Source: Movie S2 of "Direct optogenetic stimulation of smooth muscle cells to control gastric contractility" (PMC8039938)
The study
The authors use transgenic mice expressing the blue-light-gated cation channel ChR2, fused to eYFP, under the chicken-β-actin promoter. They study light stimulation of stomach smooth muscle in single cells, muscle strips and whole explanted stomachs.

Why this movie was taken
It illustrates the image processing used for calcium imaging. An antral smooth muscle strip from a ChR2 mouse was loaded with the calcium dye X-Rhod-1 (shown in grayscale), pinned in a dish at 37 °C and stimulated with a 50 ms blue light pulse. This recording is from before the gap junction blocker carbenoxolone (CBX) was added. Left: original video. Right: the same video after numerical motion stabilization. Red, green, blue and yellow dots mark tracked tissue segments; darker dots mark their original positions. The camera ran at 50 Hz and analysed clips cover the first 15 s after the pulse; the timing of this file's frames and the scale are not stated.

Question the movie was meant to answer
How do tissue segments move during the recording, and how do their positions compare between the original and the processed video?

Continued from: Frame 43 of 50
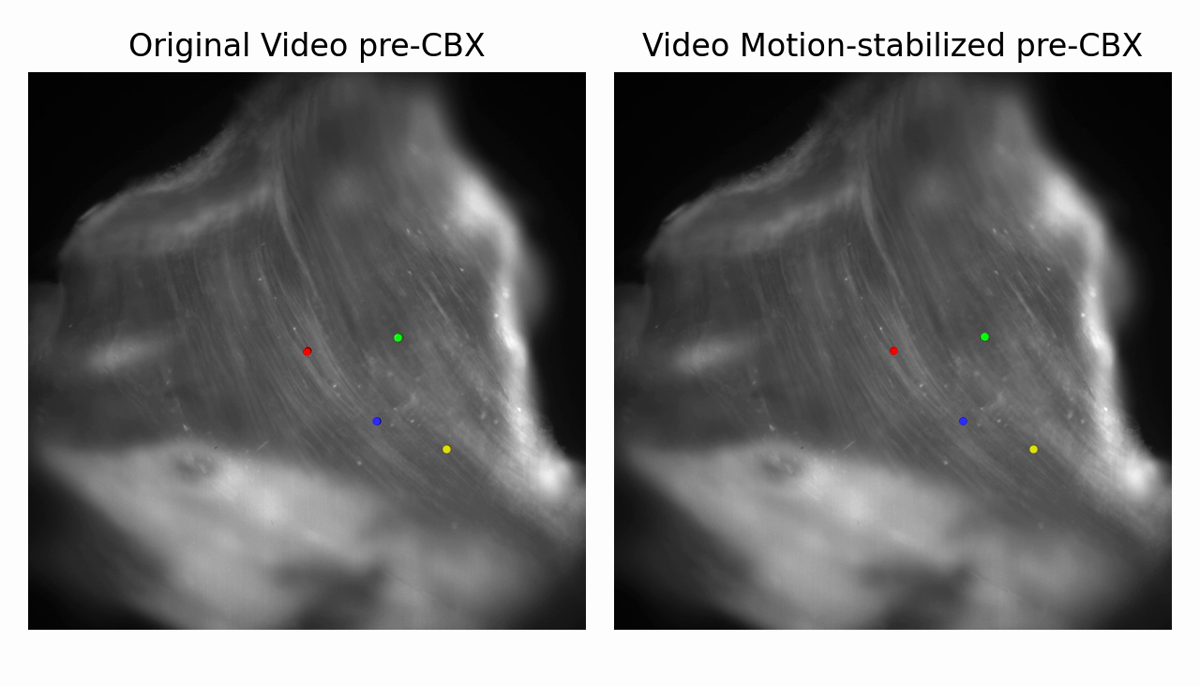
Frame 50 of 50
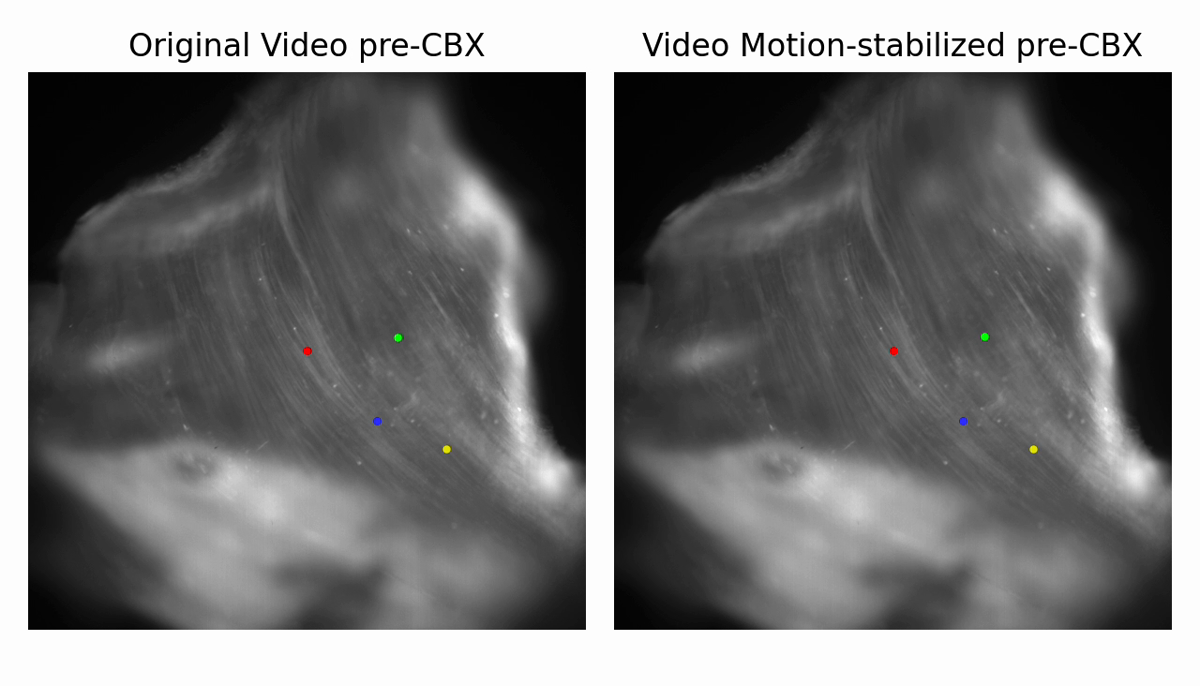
The muscle is now almost back in its starting configuration, with only the last of its recoil still under way. In the original recording, the central segment farther from the fold gives up part of its remaining offset toward the fold, and the segment nearest the fold comes back onto its mark. The two nearer the lateral margin hold about one tracking step off. This late recovery weakens my suggestion of lasting repositioning between the pins.

Across the clip, the tissue moved out quickly, paused and returned slowly. X-Rhod-1 in the central muscle rose by a little over 3% of its displayed brightness with the outward movement, levelled at its peak and fell back to under 1%, where it has stopped falling. The two courses together fit a calcium-driven, temporary contraction followed by elastic recovery, with the pull probably centred near the lateral margin or in another layer. They do not show that light triggered it, because the pulse is unmarked. The four stabilized segments stayed within about one step throughout, so the brightening is not simply their sideways shift, although thickening and focus changes remain uncorrected.

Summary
The antral strip is smooth muscle whose coupled cells shorten when depolarisation admits calcium and activates myosin; ChR2 is meant to let blue light start that sequence. In this movie the muscle went through one small, reversible contraction-like cycle, and its calcium dye rose and fell with it. All four segments started on their marks (frame 1), then moved away from the lateral margin, with a slight component toward the broad fold (frames 3–10). They peaked around frames 12–18, crept back from about frame 19, and were almost home, with a small residual offset, by frame 50. X-Rhod-1 in the central muscle brightened by a little over 3% of its displayed value, peaked at about frames 12–18 and returned to within 1%, while the fold stayed level. No clock is shown, so only the order and relative speed are known. Quick movement and slower return fit a calcium-driven contraction, with elastic tissue and pins probably restoring the strip. The pulse is not visible, so a light trigger is not shown here.

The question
The movie answers this clearly for the four segments. In the original video they move about three to five display pixels, mostly across the bundles, peak around frames 12–18 and nearly return by frame 50. The three other segments move by similar amounts, within about one tracking step; the central segment farther from the fold moves least. In the stabilized video all four stay within about one tracking step of their starting positions, with the clearest residual in the segment between fold and margin. It answers only partly for the whole strip: the lateral margin moves about twice as far as the segments, roughly nine pixels, and keeps about half of that motion after stabilization, so the correction works in the central muscle but not at this edge.

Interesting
First, the muscle narrowed by about 1% across its visible bundles and hardly changed length along them, with displacement growing from almost nothing at the fold to a maximum at the margin. Free shortening of these bundles should do the opposite, so the margin or a differently oriented layer may have shortened. Confidence is moderate for the narrowing and low for its source. Strain mapping with layer-specific staining would test it.

Second, X-Rhod-1 brightened along with the movement, perhaps slightly ahead on the way up: at frame 8 it had reached about four-fifths of its peak, and displacement about seven-tenths. The rise was strongest near the margin and exceeded the loss of tissue area (a little over 1%), so crowding of dye alone probably does not explain it. I am confident of the brightening, and moderately so that calcium contributed. A calcium-insensitive reference dye would separate calcium from thickening and focus; ratiometric imaging can also correct illumination-related artefacts that tracking cannot (PMC6224482).

Third, the return was slower than the outward movement. Slow calcium clearance, slow cross-bridge detachment or viscous tissue could explain it; I am fairly confident of the asymmetry, not its cause. Fine spots near the margin also lost about a tenth of their contrast around the peak, so a slight tilt or defocus may accompany the contraction. Force recorded alongside X-Rhod-1, with and without a myosin inhibitor, would separate the causes of slow return.

